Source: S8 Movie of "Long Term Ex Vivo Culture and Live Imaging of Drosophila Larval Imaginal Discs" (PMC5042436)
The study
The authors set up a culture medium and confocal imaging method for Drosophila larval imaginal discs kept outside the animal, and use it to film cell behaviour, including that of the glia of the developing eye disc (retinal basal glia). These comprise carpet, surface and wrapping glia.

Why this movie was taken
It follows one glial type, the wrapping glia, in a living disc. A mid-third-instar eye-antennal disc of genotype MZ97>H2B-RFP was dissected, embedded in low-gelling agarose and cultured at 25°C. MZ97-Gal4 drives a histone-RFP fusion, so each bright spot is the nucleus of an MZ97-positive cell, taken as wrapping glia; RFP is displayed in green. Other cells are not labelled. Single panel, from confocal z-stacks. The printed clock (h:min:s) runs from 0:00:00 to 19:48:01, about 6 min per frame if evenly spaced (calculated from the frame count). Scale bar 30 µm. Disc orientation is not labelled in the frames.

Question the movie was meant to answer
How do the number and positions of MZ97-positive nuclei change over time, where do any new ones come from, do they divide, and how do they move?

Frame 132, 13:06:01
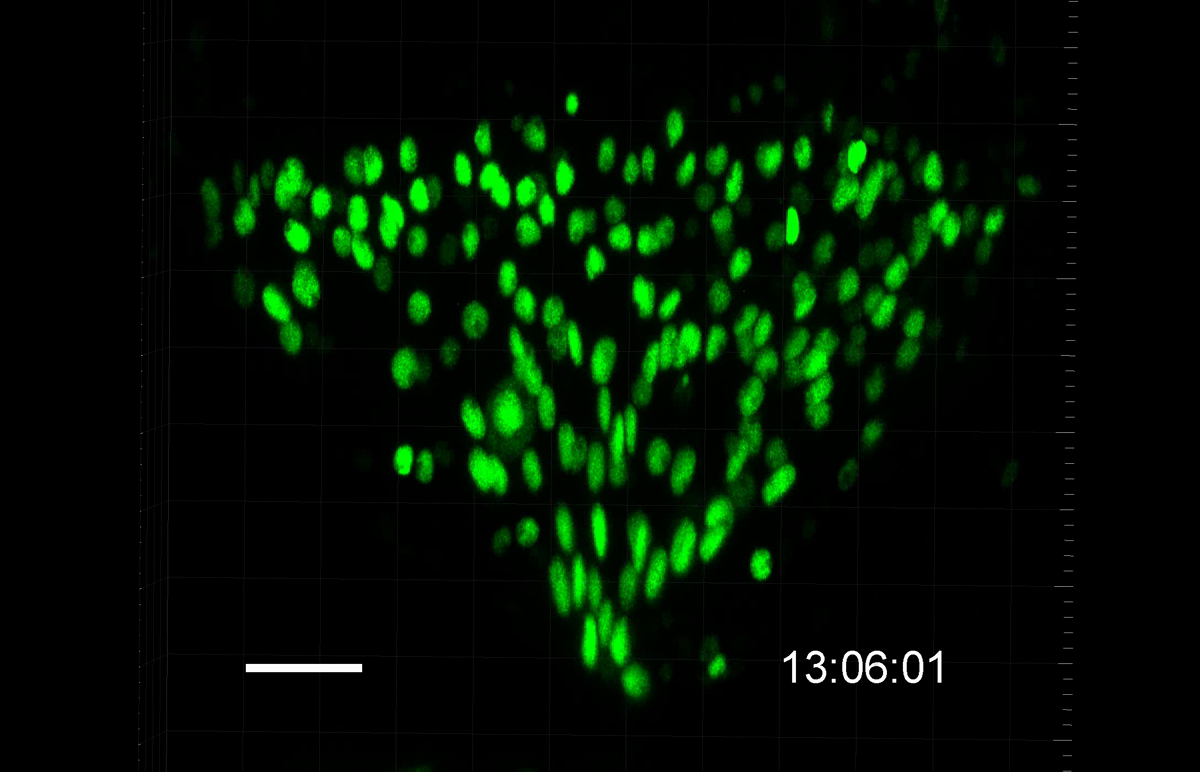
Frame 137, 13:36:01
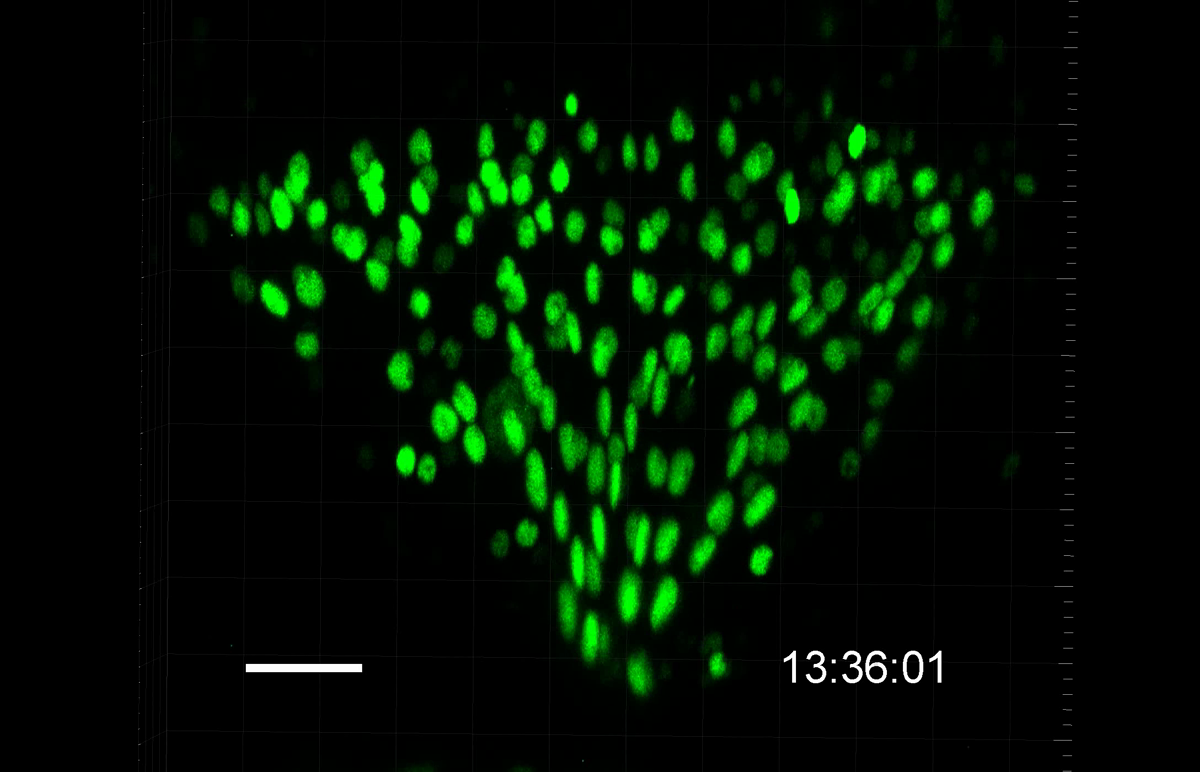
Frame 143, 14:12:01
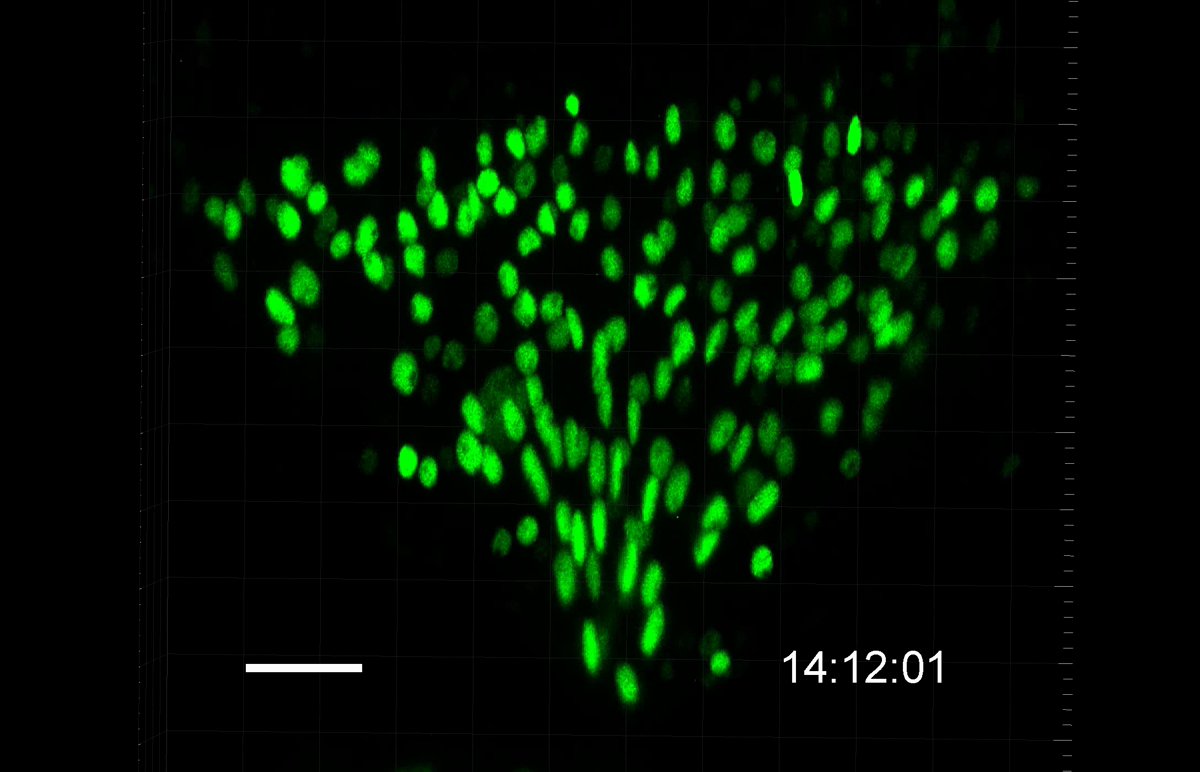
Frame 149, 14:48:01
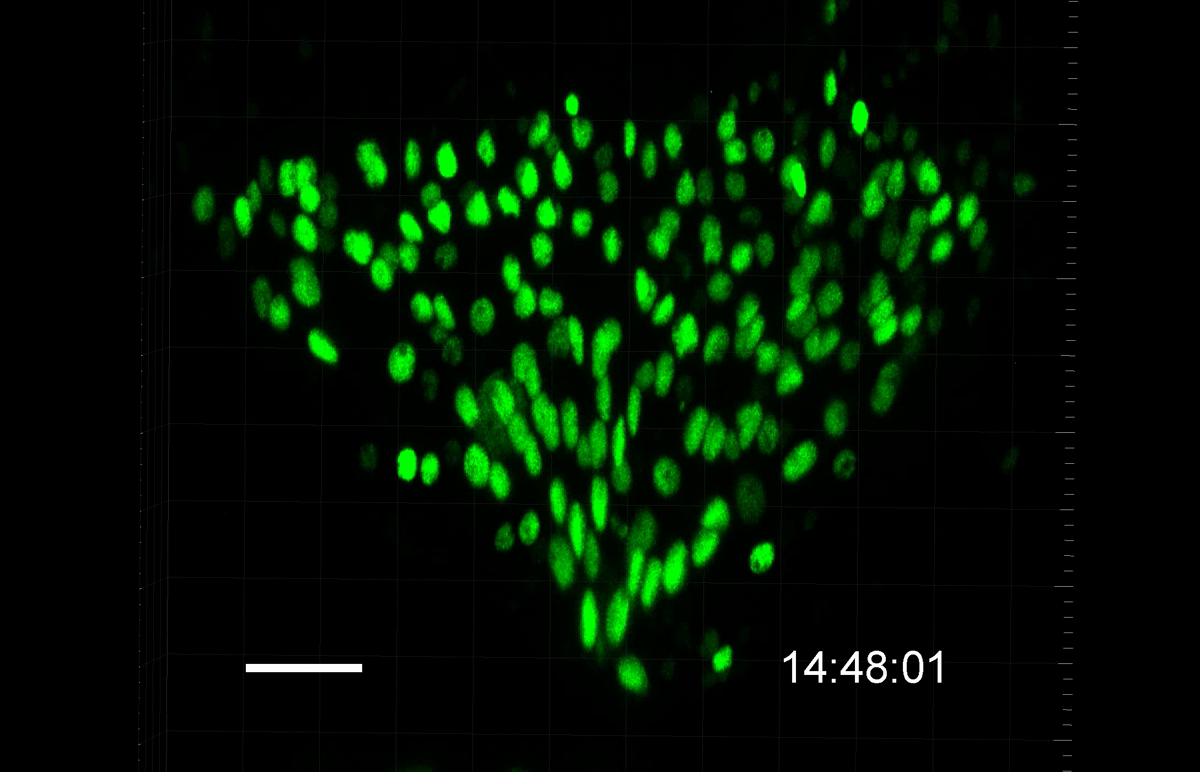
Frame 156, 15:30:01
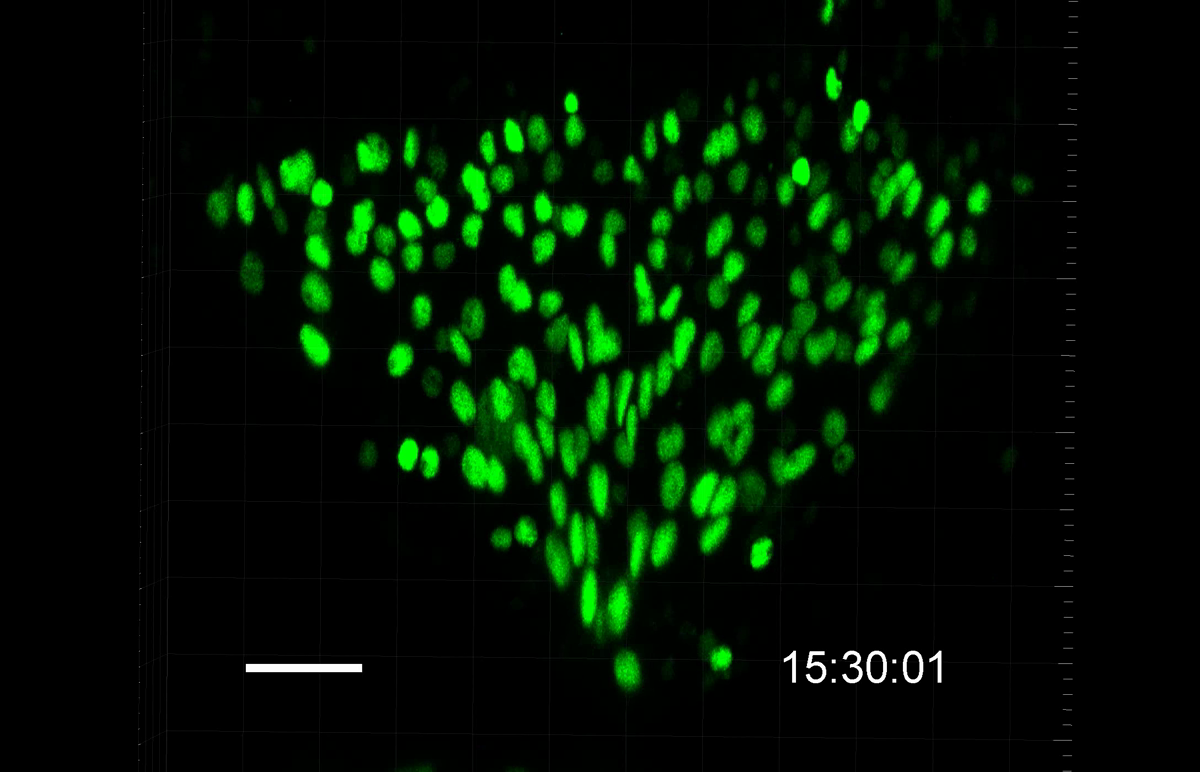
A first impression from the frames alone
A file, later a cluster of about six, of bright compact nuclei arises ahead of the glial front. Seen: several of these nuclei brighten strongly while moving only a few micrometres, and no nucleus is seen travelling out from the main field. They are compact and become as bright as mature nuclei. The rest of the front hardly advances then. Known: retinal glia normally stay behind the morphogenetic furrow. Inference: they could be glia that overshot the furrow before expressing MZ97, glia on another nerve crossing the disc such as Bolwig's nerve, antennal-disc or peripodial cells with MZ97 activity, or a culture-induced response. Cells entering from outside the field are possible for the most anterior ones.

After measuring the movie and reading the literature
Glia gather ahead of the front, one flank
Late in a 20-hour culture of one fly eye disc, about seven bright nuclei, probably glial, gather roughly 8 to 30 micrometres ahead of the glial front on one side; one of the seven visibly moved out of the main group, two lit up close to where they stayed, and the origin of the other four is not settled.

Nothing in this movie marks glia, axons, the furrow or depth, and the one other MZ97 disc filmed long enough does not repeat the event. What follows is one disc.

In the fly eye disc, glia crawl in from the optic stalk and stop a few rows behind the furrow, where some become wrapping glia and switch on MZ97. The first reader saw bright nuclei arise ahead of that front and none leave the main field.

The forward group is real. From about 14 h, bright nuclei build up on the right flank, reaching about seven at the end. The detector counts ten or eleven peaks, but it splits elongated nuclei; the list for frame 199 holds three such pairs. Of five bands along the front, only this one breaks away: its leading edge ends about 24 µm ahead of the centre. Frames are not duplicated and show no jump, and three dim nuclei near or left of it moved about 1 µm in nine hours. Some other nuclei on this flank did move forward, one of them by 18 µm, so the flank as a whole may be spreading.

Origins are mixed. One of seven sat saturated in the front row at frame 103 and is followed about 27 µm forward to the end; so the reader's claim that none travels out is wrong. Two of seven lit up while moving only about 8 µm; that part is right. One brightened at the cropped edge and moved back, perhaps from outside. Three are unresolved.

The best reading is a local forward spread of retinal glia, some lighting up ahead and at least one positive cell following (55%). The authors report in situ onset at the front and plot some forward tracks, but mark new nuclei only to 8 h and do not discuss this group. Whether the furrow was passed is untested.

If it was, the nearest known case is the chain of glia beyond the furrow after dMyc loss, mostly without a wrapping-glia marker. Cell death rises in cultured discs at 12-18 h, so stress could contribute; this is a correlation across different discs. Against it, and for another population, another disc has a patch of Repo-channel signal ahead of the front at time 0. Bolwig's nerve runs on the midline, which disfavours but does not exclude it. Movies S6 and S7 end too early.

The test is to fix such discs and matched uncultured ones, stained for Repo, axons, a furrow marker and a peripodial marker. For now it is a modest variation on known behaviour.

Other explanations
1) Non-retinal or non-glial MZ97-positive cells (peripodial, antennal, other). For: very dim nuclei lie farther forward for many hours; edge cell C; Repo patch ahead of the front in S10 at frame 1. Against: A came from the front row; the dim ones neither move nor brighten much. About 15%.
2) Glia on Bolwig's nerve. For: single file of elongated nuclei along one axis. Against: in late L3 the nerve runs on the midline of the peripodial layer, while the file is about 65 µm from the stalk axis (x 850 against about 600); the disc may be tilted, so not excluded. About 15%.
3) Bright cells sliding in from depth or from outside the field. For: C; blurred spot at the top edge at f134-138. Against: B stays sharp and in frame throughout. May hold for up to 4 of 7. As the whole answer, about 10%.
4) Drift or display artefact: four other bands and dim neighbours do not follow. About 5%.
Culture stress is a possible cause under the main explanation: caspase-positive cells rise to about 700 in cultured discs against about 170-290 in vivo at 12-18 h (S2 Fig E), the right hours; correlation across different discs only.

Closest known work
Nearest: PMC5360344 (opened, passages): loss of dMyc in eye progenitors makes retinal glia pass the furrow as chains that never detach, promoted by JNK. Same: chain of presumed glia ahead of the normal limit. Different: genetic, fixed discs, most overmigrating glia lack the wrapping-glia marker sprouty (present in 1 of 10 discs); here nuclei are MZ97-positive and the furrow is not marked. Left as new: a live view of MZ97 nuclei gathering forward in one unmanipulated but cultured disc.
PMC5796731 (opened, passages): cites overmigration after carpet-cell ablation or reduction; normally glia stay behind the furrow.
PMC7595039 (opened, passages): MZ97+ glia derive from surface glia and do not divide; no forward group in the passages read.
PMC4388393 (opened, passages): position of Bolwig's nerve.
PMC8396793 (not opened, abstract only): glial response to neuronal death.
PMC5042436 (source, opened).

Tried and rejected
All nuclei arising in place: rejected, 1 of 7 is traced from the front row. Whole-disc drift: rejected. My raw counts of 10-12 nuclei: corrected to about 7 because the detector split elongated nuclei. Back-tracks of B before f121 and of A before f97 jump to other nuclei and were discarded; how A reached the front row is unknown. All-track median velocities are contaminated by axis ticks at x about 1071 and unused. Brightening-rate comparison (cluster nuclei 24.7 and 51.5 per h, others' 95th percentile 19.5, maximum 36.6) is contaminated likewise and unused. Smaller nuclear size is not established.

